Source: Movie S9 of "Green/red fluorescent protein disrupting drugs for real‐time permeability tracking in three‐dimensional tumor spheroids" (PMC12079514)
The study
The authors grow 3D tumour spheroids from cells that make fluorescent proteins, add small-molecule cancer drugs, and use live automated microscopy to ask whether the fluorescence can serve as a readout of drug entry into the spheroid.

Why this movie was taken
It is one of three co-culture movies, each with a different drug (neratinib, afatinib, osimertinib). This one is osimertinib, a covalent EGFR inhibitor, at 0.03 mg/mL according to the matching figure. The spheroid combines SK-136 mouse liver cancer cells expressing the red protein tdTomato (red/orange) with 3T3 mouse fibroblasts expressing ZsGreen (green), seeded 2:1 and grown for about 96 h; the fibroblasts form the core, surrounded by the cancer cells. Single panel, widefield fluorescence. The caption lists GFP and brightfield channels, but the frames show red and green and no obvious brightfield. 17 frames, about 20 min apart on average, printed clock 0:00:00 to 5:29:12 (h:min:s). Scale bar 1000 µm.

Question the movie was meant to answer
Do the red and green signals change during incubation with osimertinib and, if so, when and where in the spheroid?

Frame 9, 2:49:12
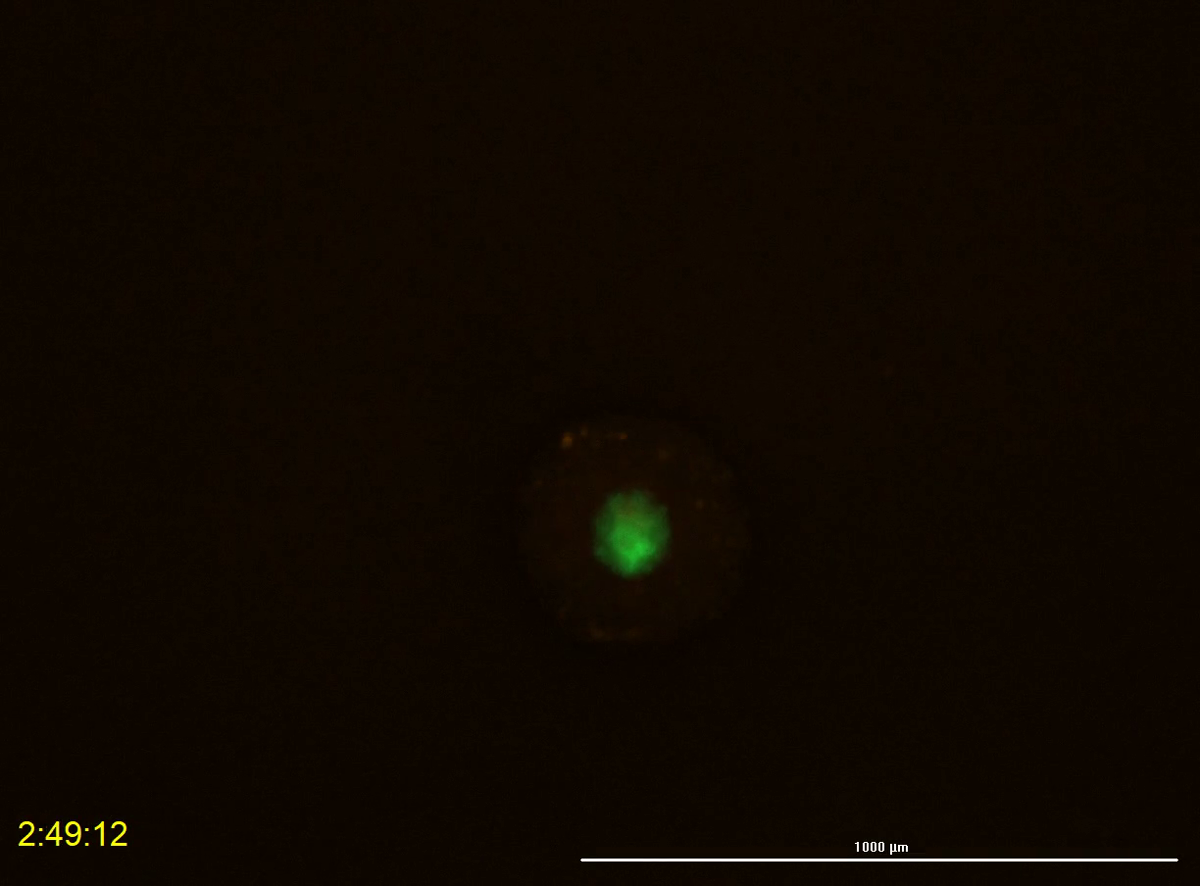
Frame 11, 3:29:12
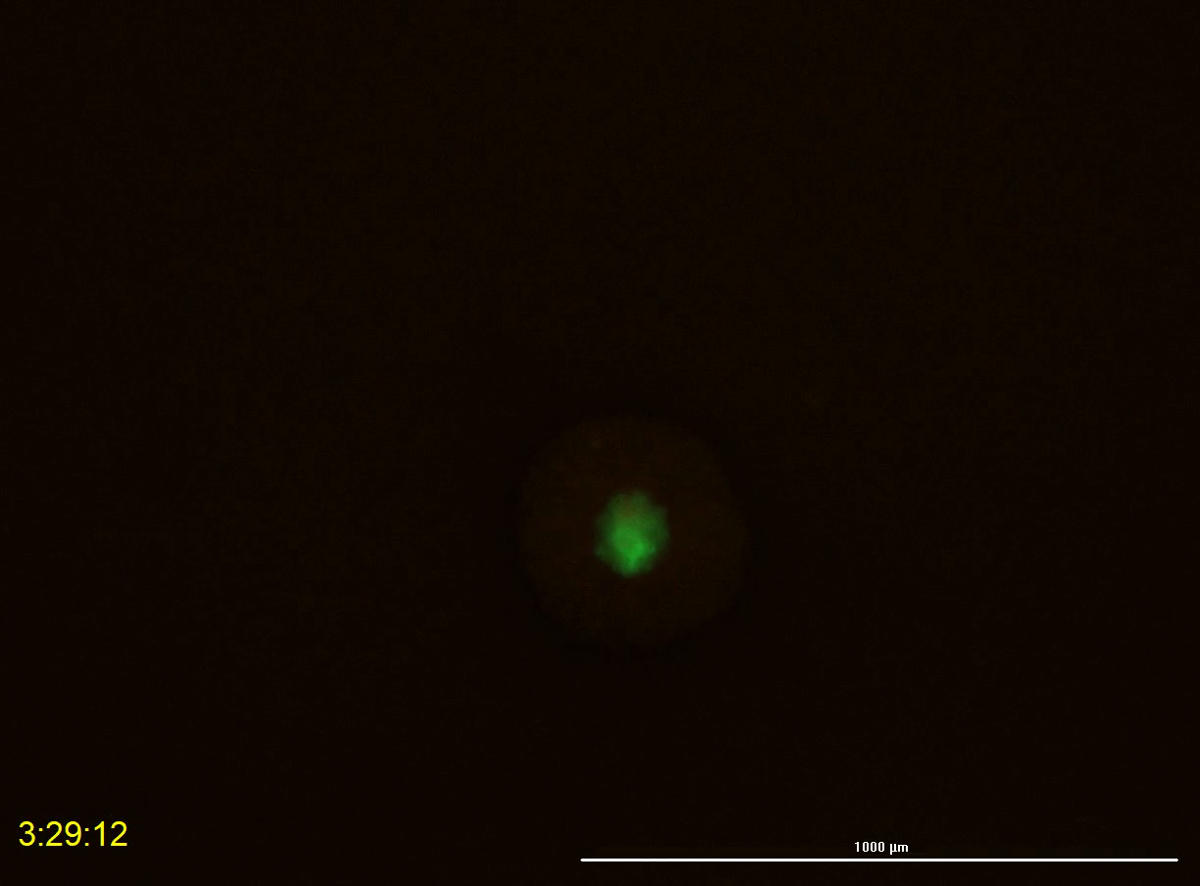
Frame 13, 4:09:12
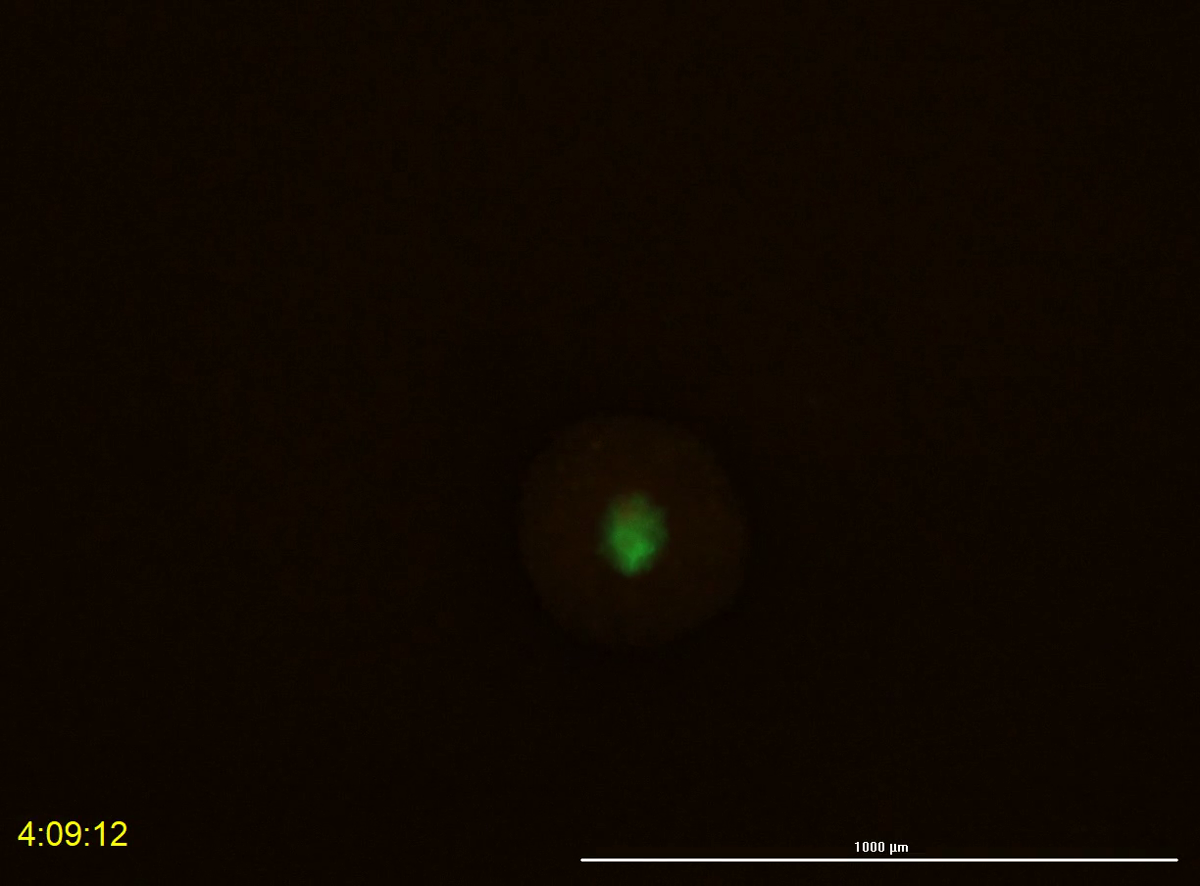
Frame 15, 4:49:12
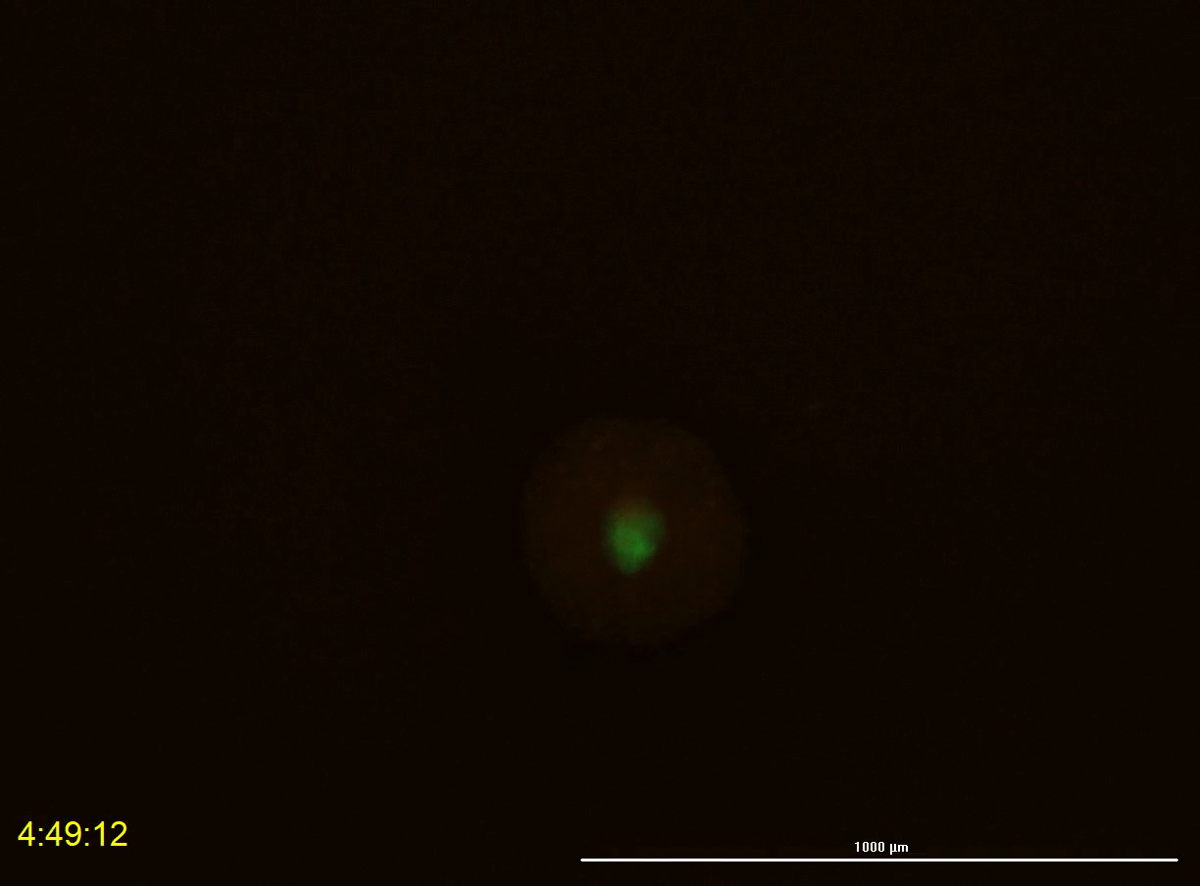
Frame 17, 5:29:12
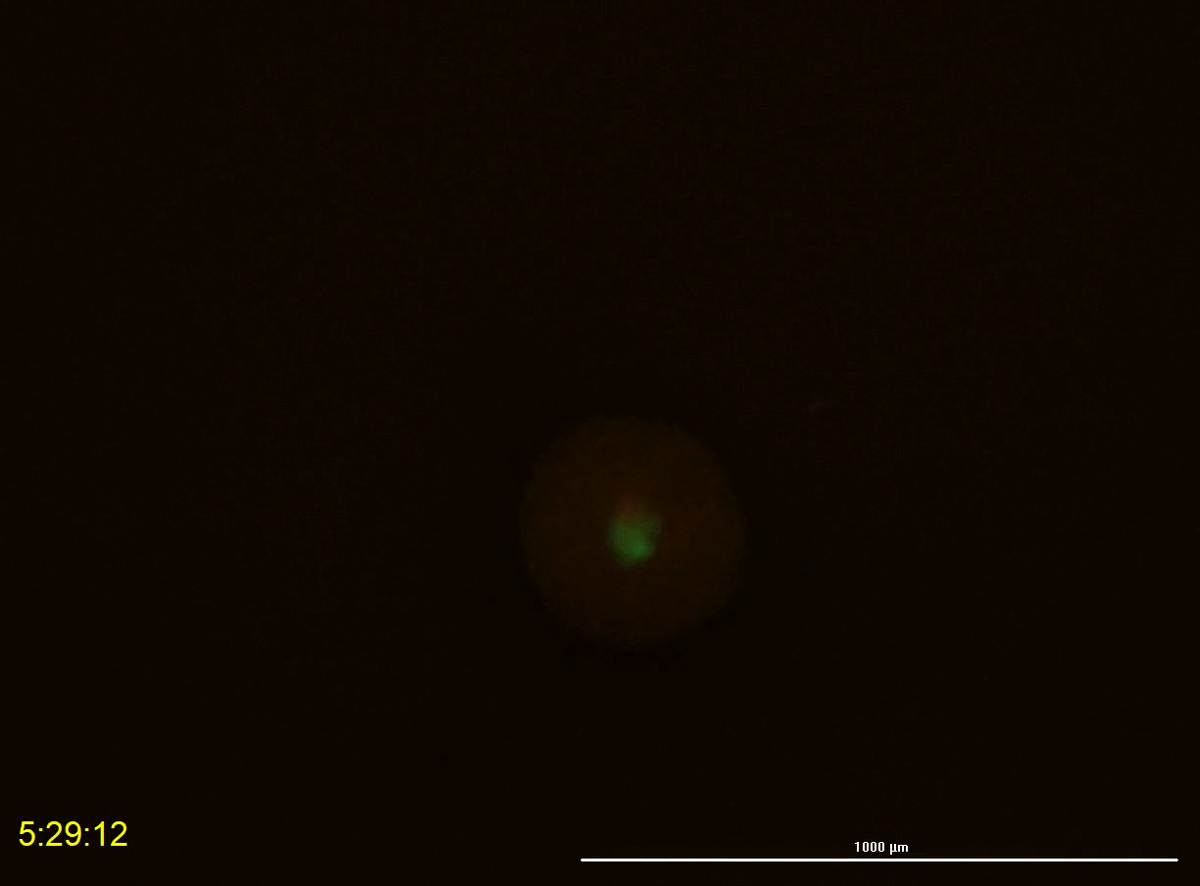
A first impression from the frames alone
A faint tdTomato-channel signal builds up across the shell after the cancer cells have lost their reporter. Seen: after the last bright cancer cells go dark, a weak, fairly uniform haze fills the whole shell disc and brightens to the last frame (about 2.5-fold from 3:09 by the earlier notes) while ZsGreen in the core falls. Known: leftover tdTomato should only leak, bleach or degrade, and overlap from a falling ZsGreen signal cannot feed a rise. Inference: a second process may be making signal in dead tissue, such as oxidised flavin or lipofuscin-like autofluorescence, or slow binding of osimertinib or its products to dead cell material. If it is drug-derived, this inadvertent signal could report drug loading better than loss of the reporter. The surround also looks slightly darker than the far background late in the movie, so background subtraction or display scaling must be excluded first.

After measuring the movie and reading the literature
Dead tumour shell slowly brightens again in red
In one spheroid filmed with osimertinib, after the tumour cells lost their red reporter a faint, even glow in the red channel roughly doubled over the next 2 h 20 min, so late red values there are not a pure measure of reporter loss.

The cause is untested: no reporter-free spheroid, phenol-red-free well, emission spectrum or raw data is available. The observation itself holds, in one spheroid.

Osimertinib abolishes tdTomato in the cancer shell by about 2:49-3:09. The shell does not then stay dark. Background-corrected red rises in 7 of 7 following steps, from 4.5 to 10.1 display units, or 3.8% to 8.6% of its early level, and 48 of 48 shell sectors rise. The gain stops at the spheroid edge. In the core it is patchy and cannot be separated from falling ZsGreen. Far background and the dark rim fall slightly, so rescaling cannot produce it, and bleed-through from falling ZsGreen cannot either. Its colour is close to that of the RFP layer. The gain is 2.3-fold, not 2.5-fold.

Other movies give limited help. The neratinib shell mean never rises, and its earliest-dark tiles stay flat (n=14) where comparable osimertinib tiles rise (n=17). However, 9 of 48 neratinib sectors gain 2-3.9 units, and glow from bright neighbours confounds them. Osimertinib specificity is therefore suggested, not shown. Afatinib never finishes fading. Three Cal33 movies lack a usable red layer and show no late green rise.

The paper contains a related rebound. In Fig. 3d, SK-136 spheroids without fibroblasts fall to near zero by 90 min in high osimertinib and climb to about 10% by 300 min at 72 h of age; 96 h spheroids, the better age match, lift only slightly. The passages I read do not mention this and call the loss irreversible. Fig. 6d plots the co-culture as zero, perhaps because a background-based threshold was applied (inference). Supplementary curves S4-S6 could not be seen.

The Methods offer an ordinary candidate the first reader did not consider: phenol red fluorescence led the authors to use HBSS for 2D SK-136, while 3D drugs were diluted in DMEM. A medium dye entering permeable dead tissue could look like this. I put 35% on an osimertinib-linked non-reporter source (15% on drug or adduct itself), 28% on medium dye, 20% on general autofluorescence, 13% on residual tdTomato or optics, 4% on artefact. Searches found no osimertinib emission in this band.

What is left is modest: in this movie, late red values include a rising term of several percent that is not reporter loss. Reporter-free SK-136 spheroids with osimertinib, with and without phenol red, would decide between the leading explanations.

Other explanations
(1) Medium dye entering permeable dead cells, about 28%. For: phenol red autofluorescence made the authors use HBSS for 2D SK-136, yet 3D drugs were diluted in DMEM; the medium background has the same orange hue; osimertinib-high spheroids look dark in FITC-dextran, called optical quenching, compatible with an absorbing dye. Against: neratinib lets in more dextran but shows less haze. Whether 3D SK-136 wells had phenol red is inferred from the Methods. 
(2) General dead-cell or oxidised-material autofluorescence, about 20%. For: red-excited oxidation products are described (PMC7221974, abstract only); the weak rise in 9 of 48 neratinib sectors fits. Against: neratinib rise is much smaller; flavin should add green, though the GFP layer may be too insensitive to show it. 
(3) Partial tdTomato recovery, or residue becoming more visible as tissue clears, about 13%. For: same colour layer, only 4-9% of start. Against: the authors call the loss irreversible, but I found no washout test in the passages read, so this is weak. 
(4) Display scaling, background subtraction, bleed-through or compression, about 4%. Against: background falls, ZsGreen falls, 48 of 48 sectors rise. The dark rim is unexplained but steady relative to background over frames 10-17 (-1.9 to -1.7).

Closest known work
PMC12079514 (opened) is the nearest: same drug, dose and cancer cells; Fig. 3d plots the rebound in monoculture without comment. Left as new: the spatial pattern in co-culture and the fact that Fig. 6d shows zero for it. Abstracts only, not opened: PMC7221974 (oxidation products give red-excited autofluorescence in keratinocytes; other stressor), PMC6092379 (green flavin autofluorescence rises in E. coli on lethal treatment), PMC5590147 (intrinsic fluorescence of nintedanib in cells; other drug, lysosomal). No paper on osimertinib emission in an RFP channel turned up; title and abstract search only.

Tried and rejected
Global rescaling or pedestal drift (background falls). ZsGreen bleed-through (green falls; R:G stays near 2). Growth or focus change as sole cause (edge fixed). Background-flattening halo as source (rim steady while the shell rises). Fibroblasts as a requirement (monoculture plot rebounds). Late green rise in Cal33: 0 of 3 movies. My earlier statements that surviving bright specks do not brighten and that the gain covers the core evenly were unmeasured or too strong and are withdrawn.

